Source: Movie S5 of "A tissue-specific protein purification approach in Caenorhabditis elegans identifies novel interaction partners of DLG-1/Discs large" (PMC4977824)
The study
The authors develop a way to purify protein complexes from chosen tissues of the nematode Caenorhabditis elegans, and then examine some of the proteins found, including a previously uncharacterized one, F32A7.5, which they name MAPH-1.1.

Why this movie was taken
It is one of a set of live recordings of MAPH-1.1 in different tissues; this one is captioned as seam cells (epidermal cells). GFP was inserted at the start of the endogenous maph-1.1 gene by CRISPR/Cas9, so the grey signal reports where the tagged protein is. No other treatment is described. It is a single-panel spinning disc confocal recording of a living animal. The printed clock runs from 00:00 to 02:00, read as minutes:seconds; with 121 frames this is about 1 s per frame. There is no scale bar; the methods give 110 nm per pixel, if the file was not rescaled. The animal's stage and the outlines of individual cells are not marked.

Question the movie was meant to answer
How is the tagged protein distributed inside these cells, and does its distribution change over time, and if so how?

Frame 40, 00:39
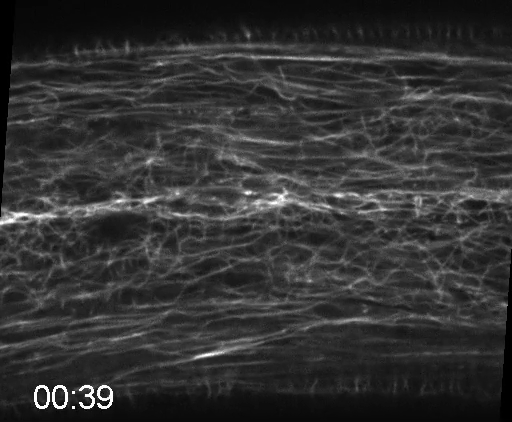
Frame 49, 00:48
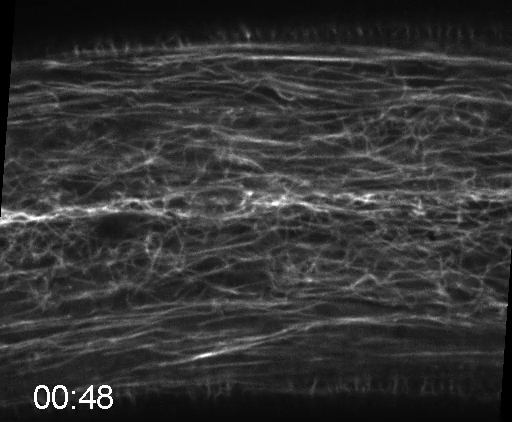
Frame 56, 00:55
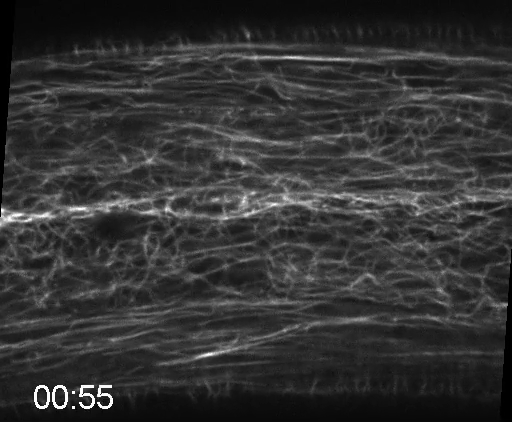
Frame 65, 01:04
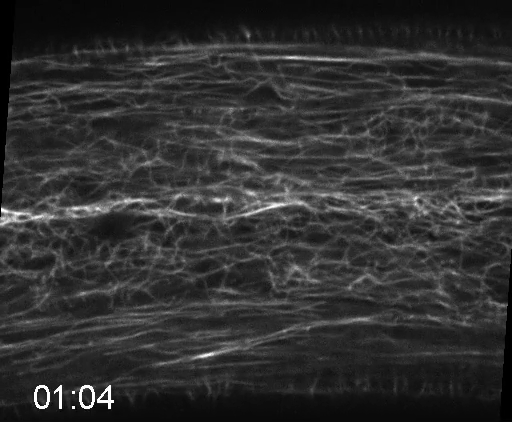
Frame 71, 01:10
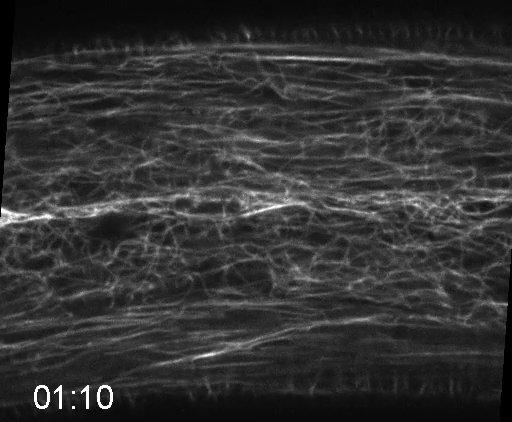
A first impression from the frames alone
An axial track buckles twice at what looks like the same body-fixed site, about 80 s apart. A track lifts into a rounded hump at about 00:34-00:39 and sinks. Another hump rises at 01:53-01:56 and is nearly flat by 02:00. After the 01:42-01:51 slide of the flank is subtracted by eye, using the stubs and the step-like kink as references, the two humps fall at nearly the same place on the tissue. The notes treat them as separate events. The first hump came when the animal was still, so body movement alone cannot explain both. A recurring buckle at one site suggests a fixed weak point between two lasting attachments, an organelle beneath, or a localised motor pushing there. The cause is a guess, and the match of position is a visual estimate.

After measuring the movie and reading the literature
A microtubule track arches repeatedly at one spot
In one living worm, three short-lived arches rose and flattened on lengthwise tracks within about half a micrometre of one point on the body in two minutes, but repeated tilting of tracks is common elsewhere in the same movie, so the spot cannot be called special.

The boldest claim kept is a count: three arches at one site, in one animal. Nothing here shows that the site is preferred or what raises the arches.

The first reader saw a lengthwise track below the mid-flank mesh arch twice. Both arches are real: f34-f40 and f113-f120. A third, at f22-f24, is absent one frame either side. After subtracting edge-stub movement (about 14 px over the slide), patch matching places all three within 2-5 px, about 0.2-0.5 um. A slope measure independent of that patch recovers the three, though the last only nearer the crest and at a relaxed threshold, with an extra bout at f73-74 that I do not see as an arch. The flat site also matches the patch at 0.73-0.76, so matching is partly to surroundings. A smaller f91-92 arch is not counted.

The place is where an oblique bundle fans out over a dark lens-shaped gap. Edge stubs were still during the first two arches (at most 0.2 px), less than the 1.4-2.9 px of excess contour, so gross body shortening is unlikely; the stubs may be in another layer, however. The last arch follows the slide, and its excess length could not be traced. Flattening within one frame favours a released bend over shrinkage at the published 0.76-0.85 um/s, but lane swapping is possible. A lengthwise push against a held point is inference; no filament was marked.

Is the site special? The test came out against it: 53 of 241 boxes in the same band show two or more transient tilts, and 20 show three or more. The test is also blunt: shuffled frames give 30 and 16. Muscle Movie S1 is full of bends, and one of its tracks bends, straightens and kinks again at a gap corner. Chance recurrence therefore remains the leading rival, about even odds.

The tissue may be muscle rather than seam, from resemblance to S1 and the muscle panel of Fig. 7d, but the paper's seam panel also has lengthwise tracks and no boundaries are marked.

The source paper reports shrinkage and FRAP; Fig. 7d and Fig. S6 show no bending. The nearest paper opened, PMC4790857, shows transient bends made against pinning points in cultured cells, relaxing with shape restored. What is left as new is small: three arches at one body-fixed site in a living worm. Photobleached marks on the track, tissue and attachment markers, and several animals would decide.

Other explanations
1) Ordinary widespread bending meeting at one place by chance: about 0.5 for the recurrence. For: S1 is full of bent tracks; control tilts 53/241 (S5 lower), 91/238 (S5 upper), 204/979 (S1). Against: tilts are not arches, and the shuffled null is high (30/241).
2) Microtubules growing and shrinking along a curved path, or a different lane becoming visible: about 0.25. For: published shrinkage 0.76-0.85 um/s; crest brightens from ratio 1.11 to 1.25-1.29 in (a). Against: (a), (b) flatten in one frame, while about 40 px (4.4 um) at that rate needs about 5 s; but two ends shrinking, or breakage, would be faster.
3) Unlabelled passing organelle: about 0.1. Dark space under the arch fits; it is also dark when flat, and no body is seen moving.
4) Body movement: about 0.05 for (a), (b); about 0.3 contribution to (c). Against for (a), (b): stub shift <=0.2 px.
5) Focus change or splice: <0.05. Stub NCC 0.93-0.98 over the early steps, no repeated frames.

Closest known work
PMC4790857 (opened), nearest: LLC-PK1 cells, local bends form when microtubule segments are transported to stationary pinning points and relax on release; pinning under 1 min; one bend formed and relaxed in about 25 s with original shape restored. Same: local reversible bend on a seconds scale. Differs: cultured cells, bleached marks, dynein inhibition; in the passages read, no repeat at one site. Left as new: only three arches at one body-fixed site in one living worm, with site preference untested. PMC7755398 (opened at passages): same marker, worm epidermis; organisation and growth, no buckling in the passages returned. Abstracts only: PMC4657045, PMC13159159, PMC11530518 (buckling in vitro), PMC4608005 (worm arrays).

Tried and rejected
My earlier control (50 of 304 boxes) used a slope below -18 deg, which the site itself would not pass (-8 to -16), so it is withdrawn; replaced by the relative-slope test. Frame-shuffled null shows that test has poor specificity: >=2 bouts 53 real against 30 shuffled, >=3 bouts 20 against 16; restricted to f1-103, 37 and 13. Generic arch filter and transient filter: hundreds of hits, no rate or p-value possible. Ridge tracing failed for most of (c). Site slope test also gave bouts not seen as arches, e.g. f26-27, f62-63, f73-74, f91-93, f109-110. S1 kymographs too dense to count. No period: spacings 12 and 80 s.

